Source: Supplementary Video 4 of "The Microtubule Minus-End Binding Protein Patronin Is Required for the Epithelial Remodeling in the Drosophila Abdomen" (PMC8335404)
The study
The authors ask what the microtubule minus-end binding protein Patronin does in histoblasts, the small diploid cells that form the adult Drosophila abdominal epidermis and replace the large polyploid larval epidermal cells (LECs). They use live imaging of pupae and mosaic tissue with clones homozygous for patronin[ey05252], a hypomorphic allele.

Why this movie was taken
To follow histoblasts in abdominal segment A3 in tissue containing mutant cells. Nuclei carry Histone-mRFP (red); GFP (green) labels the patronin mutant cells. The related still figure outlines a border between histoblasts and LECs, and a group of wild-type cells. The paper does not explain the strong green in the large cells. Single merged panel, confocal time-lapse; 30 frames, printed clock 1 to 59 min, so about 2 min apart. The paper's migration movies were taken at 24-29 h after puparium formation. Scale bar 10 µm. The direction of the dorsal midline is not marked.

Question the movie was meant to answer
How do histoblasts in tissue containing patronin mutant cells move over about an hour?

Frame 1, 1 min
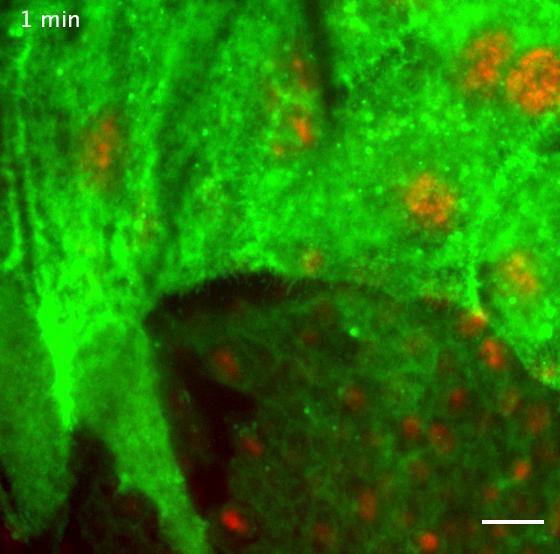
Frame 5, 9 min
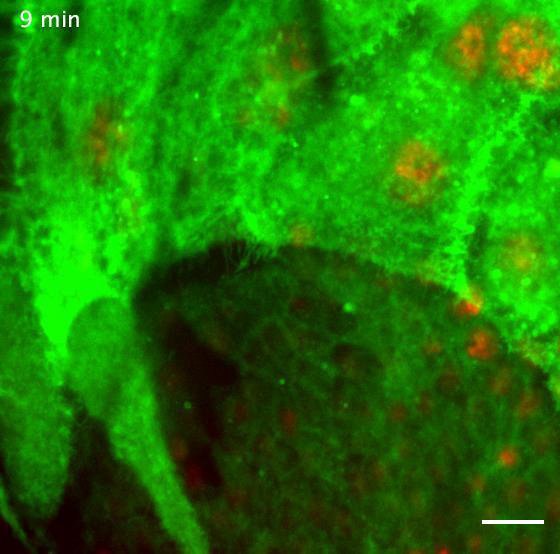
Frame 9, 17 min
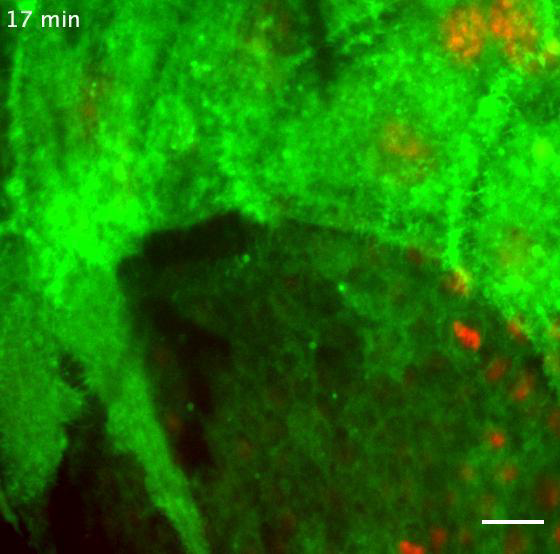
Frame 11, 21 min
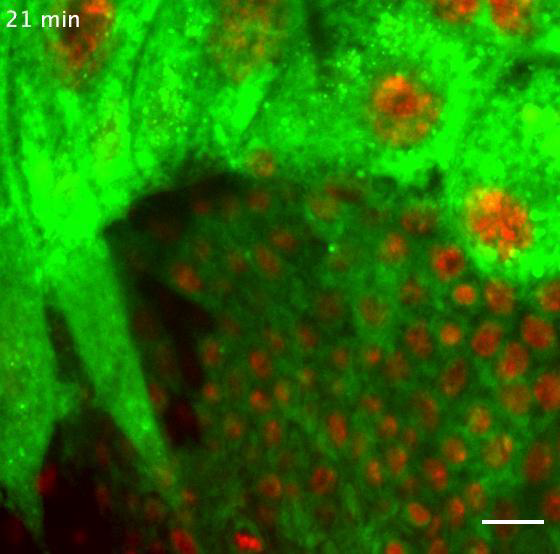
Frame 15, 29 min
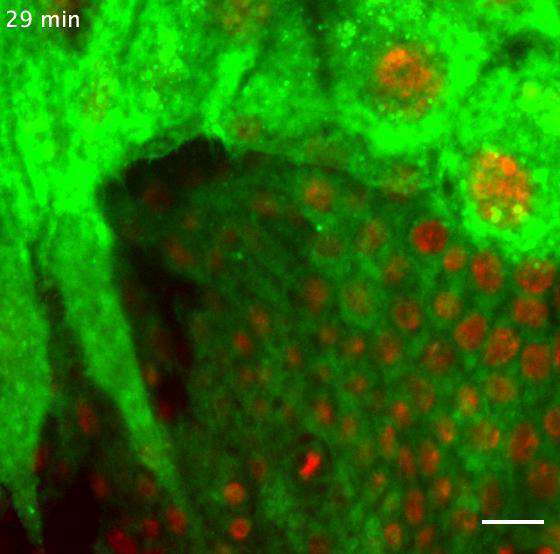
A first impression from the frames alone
A histoblast-sized nucleus stays ahead of the visible border for most of the hour. A small histone-positive nucleus, about 4-5 µm across and far smaller than the neighbouring LEC nuclei, lies on the LEC side of the border near the junction that trails fibres. It is faint at 1-11 min, clear at 19-39 min and dim by 41-49 min, and it advances with the edge. It could be a histoblast whose body lies beneath the LECs, so the true histoblast front would be ahead of the GFP border and the border would be a poor measure of migration. A leading histoblast wedged under a LEC-LEC junction could also be what opens that junction. A small non-epidermal cell below the epithelium or the edge of a LEC nucleus is possible. Continuity across the 17-19 min focal change is inferred.

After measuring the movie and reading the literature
Leading small nucleus overlaps the larval-cell edge
In one pupa, one small nucleus at the front of the advancing adult skin cells lies a few micrometres past the visible edge of the bright larval cells in most frames and travels with its neighbours, which probably means that a larval-cell rim overlaps an ordinary front-row cell, though depth was never measured.

What cannot be tested comes first: no z-section, membrane label or lineage marker shows which cell lies on top, and neither other movie opened has both nuclei and LEC fill. Overlap and depth are inferences from one nucleus in one mosaic pupa.

When the adult fly abdomen forms, small histoblasts advance as large larval epidermal cells (LECs) retreat. The first reader saw a small nucleus just past the visible border and suggested a histoblast under the LECs, perhaps opening a LEC-LEC junction.

The nucleus is there, clear in 22 of 30 frames and mostly 3–4 µm across. In 20 of those 22 the local 50% GFP step is on its nest side, by about 1–3 µm. The exceptions matter: frames 11–12, just after the refocus, put that edge on its other side, and the steepest-gradient edge is behind it in 5 of 30 frames. The lead is thus no more than about one nucleus and depends on focus and threshold.

From frame 10 it moves at 32.2 µm/h against 31.8 for a nest spot, with a steady offset; earlier it gained about 3 µm. Its position agrees within about 2 µm across the refocus. This fits one front-row histoblast (about 85%) better than a blood cell or LEC nucleus.

In frames 10–12 it lies on a shelf of intermediate GFP, which I read as a LEC rim (about 65% overall). Bischoff (PMC3314956) showed LEC retraction fibres apically, above histoblasts; fibres here are weakest in frames 10–11, suggesting that the refocus was basal and the rim apical. Against this, fibres weaken in frames 7–9 while nuclei also fade, the nucleus is the brightest locally in both focus states, and a section in the paper draws LECs basal to histoblasts. Blur without overlap remains possible (about 15%).

A count of other edge nuclei does not generalise it: 17 of 32 repeated observations are ahead at 50%, with signs flipping. Junction opening is unsupported: fibres already trail in frame 1 with the nucleus about 6 µm away, and it comes close only around frames 19–25; cause is untested.

Supplementary Fig. 3 shows the nucleus at 1 and 29 min without comment. The paper's speeds come from nuclei, so a lagging GFP border would not damage them, and wild-type Video 5 already includes leading nuclei among LEC nuclei.

Verdict: probably an ordinary front-row histoblast at an overlapping border, close to known LEC roof-tile overlap. What is left as new is this single possible LEC-over-histoblast case; it says nothing about Patronin.

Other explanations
1. Blur only: LEC light spread over a histoblast abutting the border, no real overlap (about 15%). For: lead of 1–3 µm is within one nucleus; sign depends on focus and threshold. Against: 20 of 22 clear frames ahead; at-nucleus GFP near LEC level in many frames.
2. Histoblast deep beneath LECs and well ahead of the front (about 7%). For: GFP at the nucleus is at least 0.60 of the step in 23 of 30 frames, with no clear hole. Against: small lead; possible apical position.
3. Non-epidermal cell, such as a haemocyte (about 5%). For: size; no lineage marker. Against: steady offset from frame 10.
4. LEC nuclear cap or small LEC nucleus (about 4%). For: no GFP dip. Against: size and texture through focus changes; LEC nucleus has a GFP dip of 0.58–0.91 in frames 1–24.
5. Different nuclei before and after the refocus (about 4%). For: nearly invisible in frames 8–9. Against: offset from the nest spot agrees within about 2 µm.
6. Sub-claim that it opens the junction (under 5%). For: close to it late. Against: fibres already trail in frame 1 with the nucleus about 6 µm away. No perturbation tests cause.

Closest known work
Nearest: PMC3314956 (Bischoff 2012; opened, passages). LECs overlap neighbouring LECs apically like roof tiles, most nuclei lying beneath a neighbour's protrusion, and leave retraction fibres attached apically above histoblasts. Same: tissue, fibres, apical overlap. Different and left as new: a possible LEC rim over one front-row histoblast nucleus.
PMC8335404 (source; opened): nucleus tracking, no overlap found.
PMC4538364 (opened, passages): migration measured from the nest's leading edge; no overlap found.
PMC8967408 (opened, passages): matrix under LECs and histoblasts; no overlap found.
Ninov et al. 2010, cited there, was not found in searches and not read; it may already describe this.

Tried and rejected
First tracker was off-centre by several pixels in places and was replaced. Whole-field contour gave false values of -15 to -18 µm and was replaced by local profiles. A count of other edge nuclei was run to generalise and does not: 17 of 32 at 50% is near even and flips between frames, so the wider claim 'front-row histoblasts routinely sit under LECs' is withdrawn. Lack of a GFP dip cannot assign identity, because nest nuclei also dip little (ratio about 0.8–1.1). The depth inference from brightness is weakened, since the nucleus is always the brightest locally.

